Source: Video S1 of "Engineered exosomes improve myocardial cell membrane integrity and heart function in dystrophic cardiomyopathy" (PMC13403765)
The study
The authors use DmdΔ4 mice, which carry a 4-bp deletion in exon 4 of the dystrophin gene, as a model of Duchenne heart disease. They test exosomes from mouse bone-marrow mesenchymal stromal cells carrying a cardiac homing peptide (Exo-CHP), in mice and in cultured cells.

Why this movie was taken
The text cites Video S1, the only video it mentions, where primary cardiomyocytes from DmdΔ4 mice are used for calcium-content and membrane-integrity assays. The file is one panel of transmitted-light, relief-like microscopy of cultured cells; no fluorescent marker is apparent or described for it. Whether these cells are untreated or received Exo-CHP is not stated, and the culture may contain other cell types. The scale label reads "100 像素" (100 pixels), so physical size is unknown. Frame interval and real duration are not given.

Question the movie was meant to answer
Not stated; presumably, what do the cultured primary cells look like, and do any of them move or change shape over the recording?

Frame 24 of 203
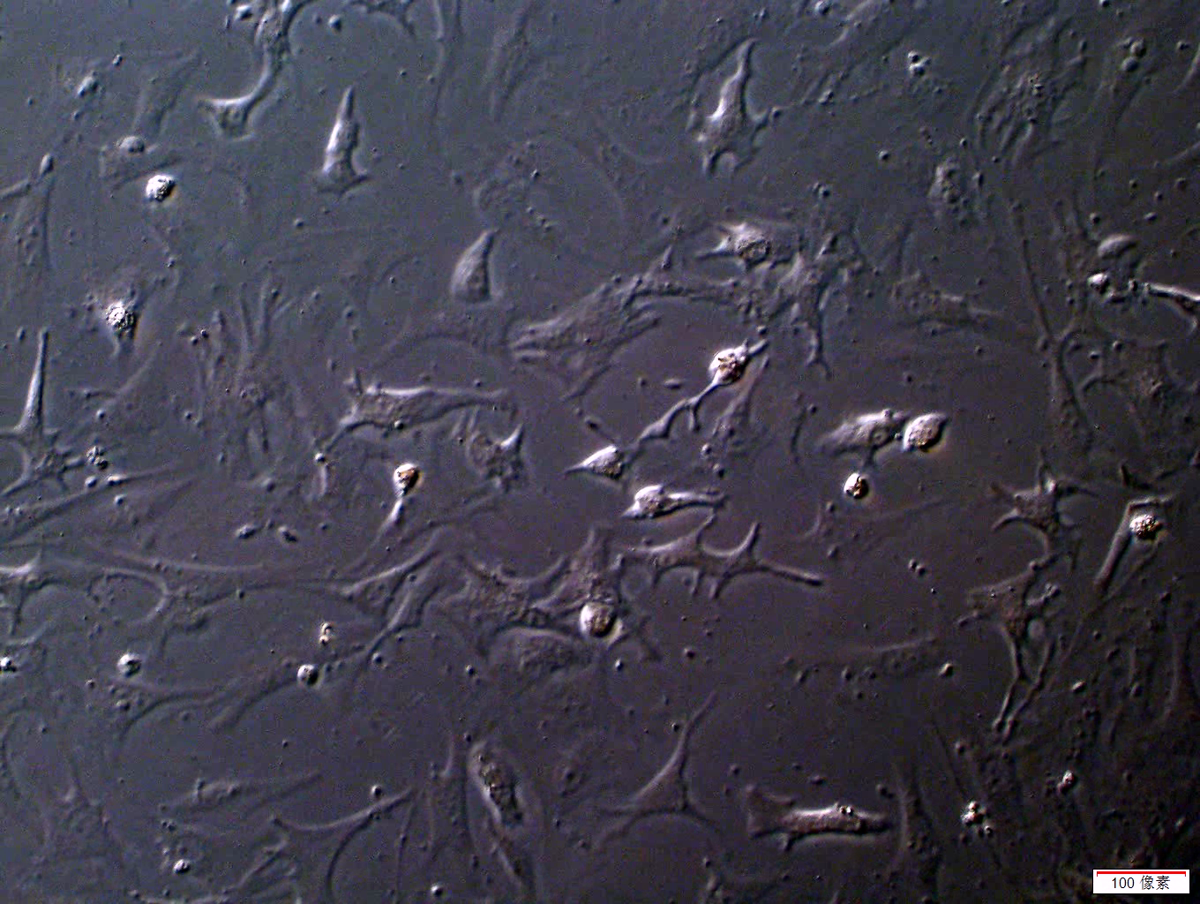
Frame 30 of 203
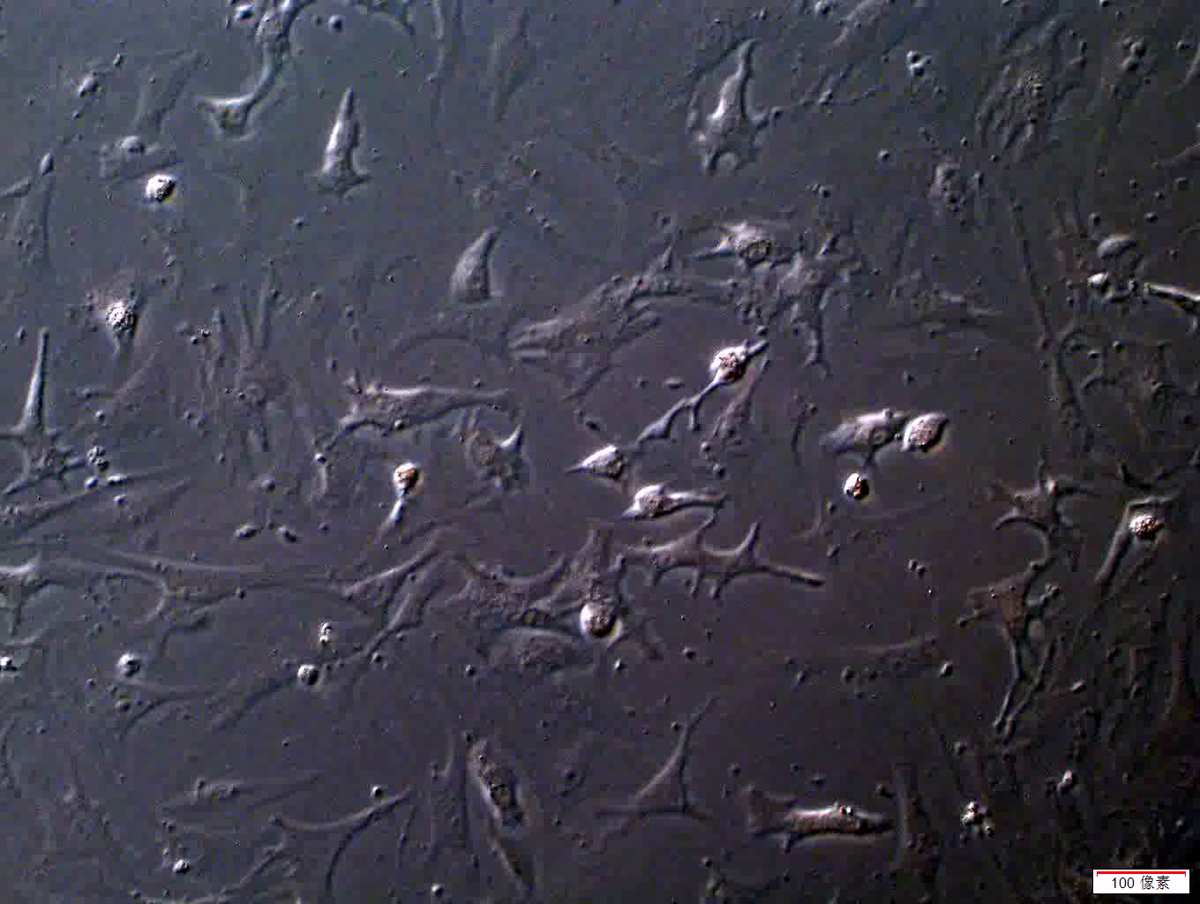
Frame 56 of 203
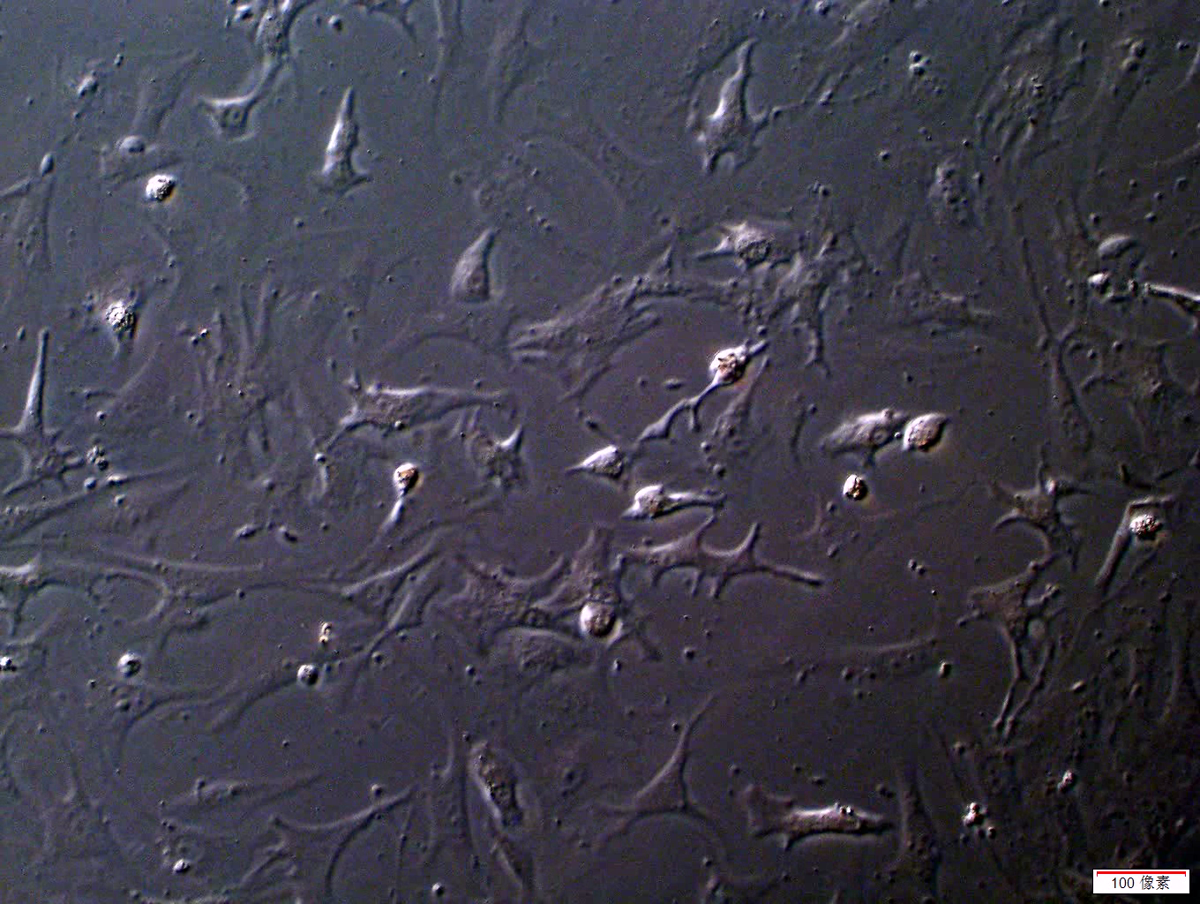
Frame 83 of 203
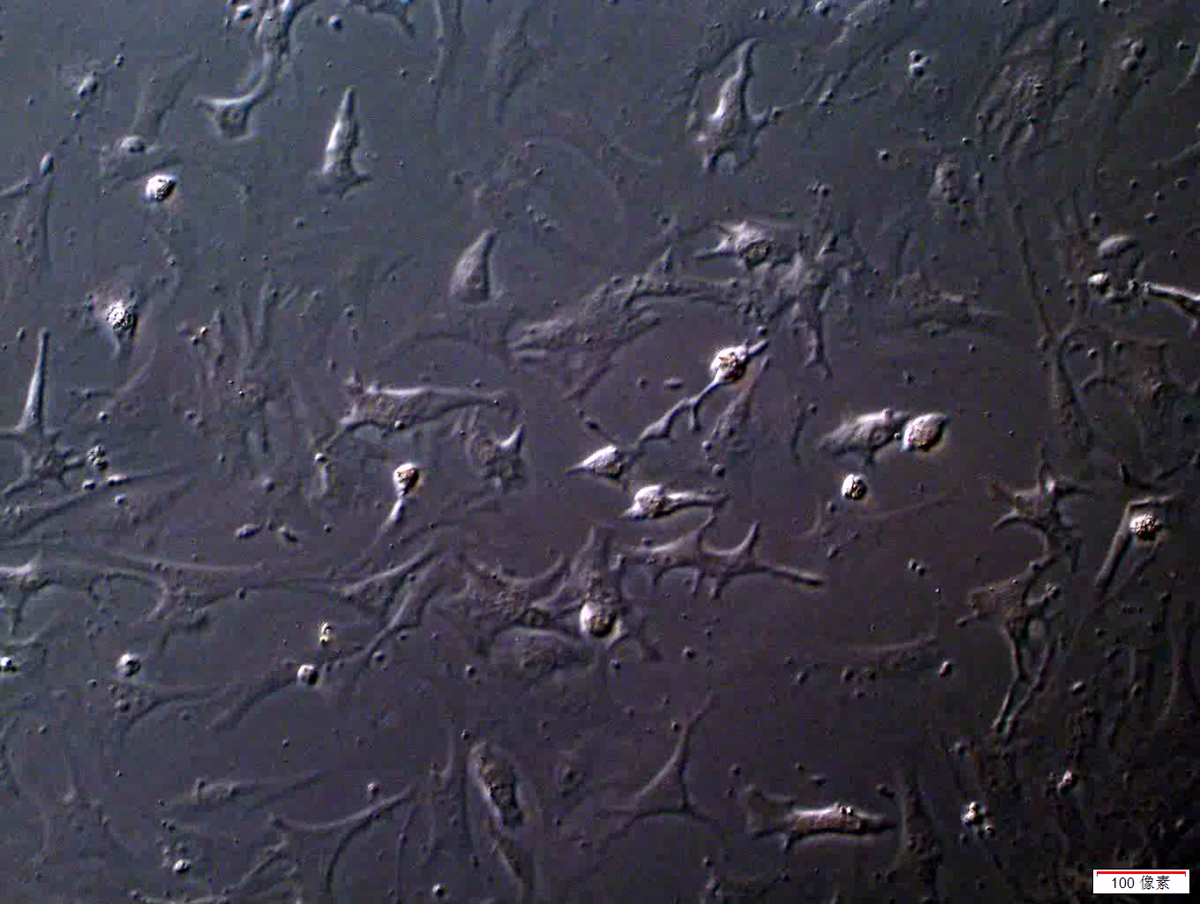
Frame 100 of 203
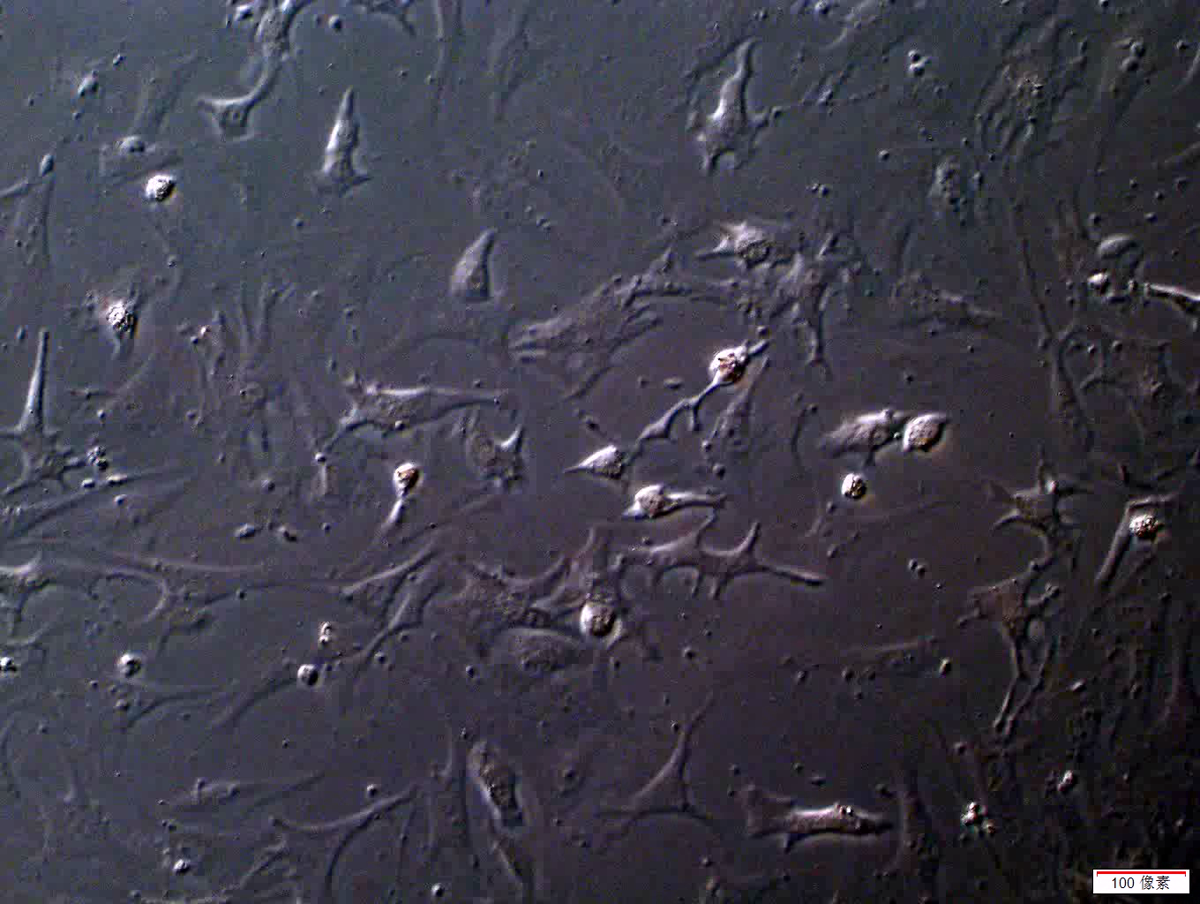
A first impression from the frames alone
Irregular beat pattern of one group is copied by the other, usually one frame later. The notes list spindle-group beats at 37, 45, 54, 58, 64, 74, 77, 83 and 86, and branched-group beats at 38, 45, 55, 59, 65, 75, 78, 83 and 87. All nine are matched at a delay of zero or one frame although the intervals vary from 3 to 10 frames. Two independent pacemakers would not readily share such an irregular sequence, so this is stronger evidence of coupling than a repeated lag alone. The exceptions, a spindle beat at 34 with no follower and a branched beat at 50 with no spindle partner, suggest that transmission can fail or that the branched group can also fire by itself. Coupling is inference; the mechanism, electrical or mechanical, is open.

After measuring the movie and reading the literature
Two heart-cell groups share one irregular beat temporarily
In one culture movie from dystrophin-deficient mouse hearts, two neighbouring groups of beating cells share an irregular beat for about fifty frames (9 of 10 beats matched), the upper group usually one frame after the lower, while outside that stretch matching is no better than chance.

Heart muscle cells in culture can beat on their own, and neighbours that touch often fall into step. The question is whether two irregularly beating groups near the centre of this field are linked. The limits come first: this is one pair of groups in one movie, with no electrical or calcium signal, blocker, frame interval or healthy control, so the mechanism is untested. Outside frames 33-89 the match is also not better than chance: 6 of 16 beats, p = 0.21.

Inside that stretch the first reader's timings hold up. Motion traces separate a lower set of cells (spindle, round, spiny, left) from an upper set (branched, cone, arc-shaped), each contracting together. Automatic peak lists equal the reader's. Nine of ten lower beats are followed in the same or next frame, against 3.5 expected. The window was picked by eye, so I searched for the best window anywhere: the real record gives nine matches, no circular shift more than seven. Over the whole movie 15 of 26 match, above every shift at all seven thresholds. Up to frame 109 the upper set trailed by one frame nine times, tied three times and never led by one; from frame 110 there is no such order. Difference images show the lower cells moving alone at 58, 64 and 74, and the upper cells one frame later.

The file is compressed and holds every tenth frame for three. Removing lower beats beside the held frames leaves 11 of 17 matched, against at most eight by shifting. In most leading frames the upper-cell pixels were refreshed while the cells stayed still, though less clearly at 74 and 77. There is no row-dependent delay. Frame 34, a full lower contraction with no upper beat, argues against simple tugging.

The best reading is temporary weak coupling, the lower group usually leading. A hidden common driver, mutual coupling, or chance remain possible. A thin process between cone and spindle suggests a route, but contact is not shown. Three other beaters in the field do not share the rhythm, and the second movie has no comparable pair.

The paper cites the video only beside a calcium-content result; Figure 6 plots end points, and no text or legend discusses beating in culture. Temporary synchrony with losses is known for heart cells joined by a fibroblast (PMC3123623), and drift followed by brief entrainment for grafted heart tissue (PMC12477673). This is a real but ordinary case of known behaviour, and nothing ties it to the mutation or to exosomes.

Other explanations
1. Independent irregular pacemakers matching by chance: about 10%. For: 6 of 16 outside the window (p 0.21); 11 of 26 beats in each group unpartnered; delays of 1, 2, 3, 4 frames from 13 to 25 look like two drifting rhythms. Against: best-window and longest-run tests (9 against 7).
2. Common unseen driver reaching the lower group first: about 10%. For: spread cells lie between and around. Against: three other beaters do not share the rhythm (weak traces). Cannot be tested here.
3. Passive dragging: about 2% for the +1 events, because upper cells are still when the lower ones peak. It may explain small lower motion at 45.
4. Codec, held frames, tearing or rolling shutter: about 3%. Cycle-preserving shifts give at most 8 of 17 against 11 with boundary beats removed; no row delay. A coding delay is less well excluded at 74 and 77.
5. Mutual coupling rather than a leader: a version of the main explanation, not excluded; zero lags at 45, 83, 103, 150, 164, 168 fit it.

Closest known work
Nearest: PMC3123623 (passages read): cardiomyocytes joined by a fibroblast synchronise with 0.7-11 ms delay, lose synchrony for under 30 beats and regain it. Same: two beating units with temporary synchrony. Differs: healthy cells, designed chambers, electrodes, known bridge.
PMC12477673 (passages read): grafted heart tissue shows brief entrainment, mean delay about 89 ms, drifting delays before and after, and a Wenckebach-like case; no gap junctions detected. Same: drift, then entrainment, then loss. Differs: graft on a beating heart, regular driver.
PMC517946: isolated rat myocytes synchronise after contact, one following the other. PMC8178324: mouse primary clusters with variable synchronised intervals. PMC5797104, PMC5684290: search openings only, not opened.
Left as new: only that this is seen in one pair of groups from a dystrophin-deficient culture; no link to the mutation is shown.

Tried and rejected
- Automatic per-cell thresholds missed visible beats; replaced by group averages.
- Claim of coupling through the whole movie: rejected, 6 of 16 outside the window.
- Claim that the lower group always leads: narrowed to frames 3-109; no asymmetry later.
- Drag, codec, tearing, chance: tested and not favoured.
- Wenckebach block: not supported beyond chance drift.
- Physical delay or speed, and genotype or treatment effect: not testable.

